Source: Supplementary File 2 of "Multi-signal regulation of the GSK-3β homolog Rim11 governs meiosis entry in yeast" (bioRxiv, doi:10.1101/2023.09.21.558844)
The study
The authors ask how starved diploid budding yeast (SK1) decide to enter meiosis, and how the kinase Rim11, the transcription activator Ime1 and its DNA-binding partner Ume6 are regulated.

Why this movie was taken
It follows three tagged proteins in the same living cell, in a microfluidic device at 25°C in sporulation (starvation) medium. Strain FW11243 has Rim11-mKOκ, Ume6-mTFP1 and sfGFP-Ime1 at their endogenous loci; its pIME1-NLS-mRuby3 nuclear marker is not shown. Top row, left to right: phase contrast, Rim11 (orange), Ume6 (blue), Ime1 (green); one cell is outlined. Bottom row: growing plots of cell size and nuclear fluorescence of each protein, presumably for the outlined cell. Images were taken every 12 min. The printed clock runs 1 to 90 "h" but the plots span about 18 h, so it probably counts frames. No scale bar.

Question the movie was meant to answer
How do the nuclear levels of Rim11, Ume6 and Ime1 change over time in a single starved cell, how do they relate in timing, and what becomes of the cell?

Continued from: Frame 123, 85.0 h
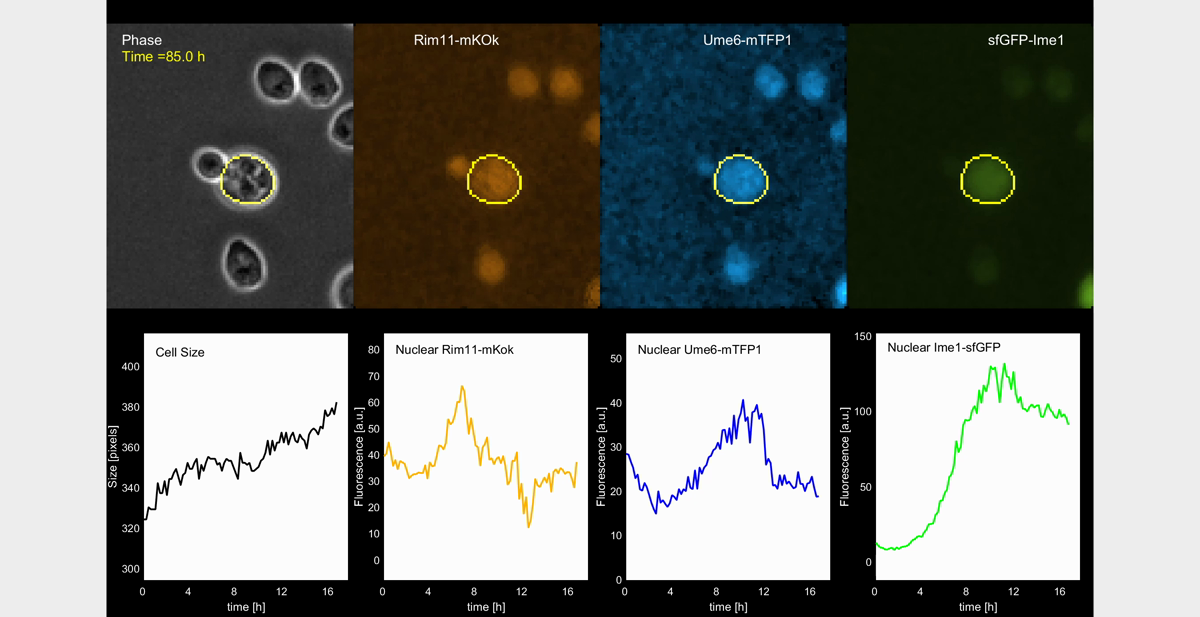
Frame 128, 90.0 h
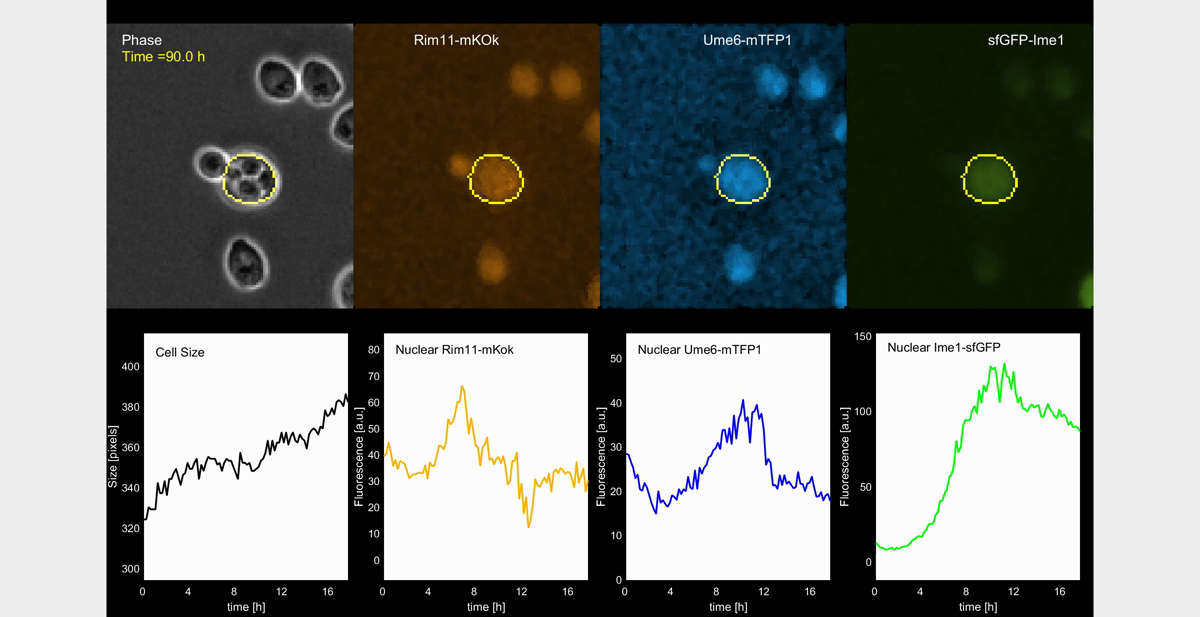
The cell has now sporulated. Over this last hour the dark bodies inside the mother sharpen into rounded compartments, probably four though not all are clearly separable, divided by bright partitions that persist from about clock 87. This makes vacuole fragmentation, my earlier alternative, unlikely, and cells in the companion movie take on the same look once they hold four histone-marked nuclei. In other work, a prospore membrane encloses each haploid nucleus [PMC10890087] and a thick wall then forms between its two layers; young walls could give these bright partitions.

The regulators change little: Ume6 stays low near 19, Ime1 slides to about 88, and Rim11 fluctuates around 30. All remain diffuse, so these "nuclear" values probably no longer report a single nucleus.

In this cell, then, nuclear Rim11 peaked near 7 h, Ume6 and Ime1 near 10-11 h, Ume6 fell by 13 h, and spores became visible around 17-18 h. The low-Ime1 neighbours form no visible spores, but they lost their Ume6 spots near 5 h and collapsed near 9 h, probably dying, so they are a poor test of whether Ime1 is limiting. The living, low-Ime1 daughter is a fairer comparison, though only one cell.

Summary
Ume6 marks early meiotic promoters, and in other work starvation-induced Ime1 docks on it with Rim11's help to switch those genes on. In this movie, the outlined cell seems to have finished a mitosis first: by about 2.5-3 h, Ume6 marked separate nuclei in mother and bud. Ime1 stayed near background until about 3 h, then climbed. Rim11 began rising after about 4 h and its spot over the Ume6 nucleus brightened, peaking near 66 units at 7 h. It then fell back to about 37 by 10 h, leaving a weaker spot, while Ime1 rose to about 130 and Ume6 to about 40, both near 10-11 h. Between about 11.5 and 13 h, Ume6 halved and lost its compact spot, nuclear Rim11 sank to the cytoplasmic level, and Ime1 began a slow decline. In other work Ume6 falls after prophase I under Ndt80 control [PMC10550318], and in the companion histone movie Rim11 reaches its low around meiosis I, so the divisions probably began around then, but they were not seen. By 17-18 h the mother contained rounded compartments, most likely spores. Three low-Ime1 neighbours lost their Ume6 spots near 5 h and collapsed near 9 h.

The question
The movie answers the question partly. For this cell the timing is clear: Ime1 starts to rise first (clock 15 to 28), Rim11 peaks first (clock 35-36), Ume6 and Ime1 reach their highs together (about clock 52-59), Ume6 falls by clock 66, and spores are visible by clock 87-90. The companion movie shows a similar Rim11 peak hours before meiosis I in another cell with a different tag. This movie shows nuclear co-occurrence, not binding or phosphorylation, so it cannot show which protein drives the others. The haze in the Ume6 channel follows Ime1 and is probably largely sfGFP bleed-through, but the compact spot and its loss while Ime1 is still high are real. After about clock 62, the diffuse signals make "nuclear" values doubtful, and the hidden nuclear marker prevents checking. One sporulating cell cannot show how variable this order is.

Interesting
1. Nuclear Rim11 falls while Ime1 is still climbing. The cytoplasmic signal rises and the whole-cell total does not fall, which favours export over degradation, though some bleed-through is possible. A short kinase pulse might suffice to phosphorylate its targets. The fall is clear; its cause is not. Test by depleting Rim11 from the nucleus before or after 7 h and scoring sporulation.

2. The attached daughter gains Rim11 but shows almost no Ime1 and forms no spores. Small size or youth may block IME1 induction. I am confident of the contrast, but it is a single pair. Test by comparing many mother-daughter pairs by size and age, then inducing IME1 artificially in daughters.

3. Three low-Ime1 neighbours lose their compact Ume6 spots at about clock 24-26, then at clock 45-46 each shrinks and loses its vacuole within about 12 min, with Rim11 and Ume6 signals spreading through the cell. The outlined cell keeps its size. Vacuole rupture and death are likely, so these cells never had the chance to sporulate later. Near-simultaneous collapse suggests a shared stress that differently prepared cells survive or not. The change is clear; its meaning is uncertain. Test with a vacuole dye, a viability dye and refeeding, while monitoring flow.

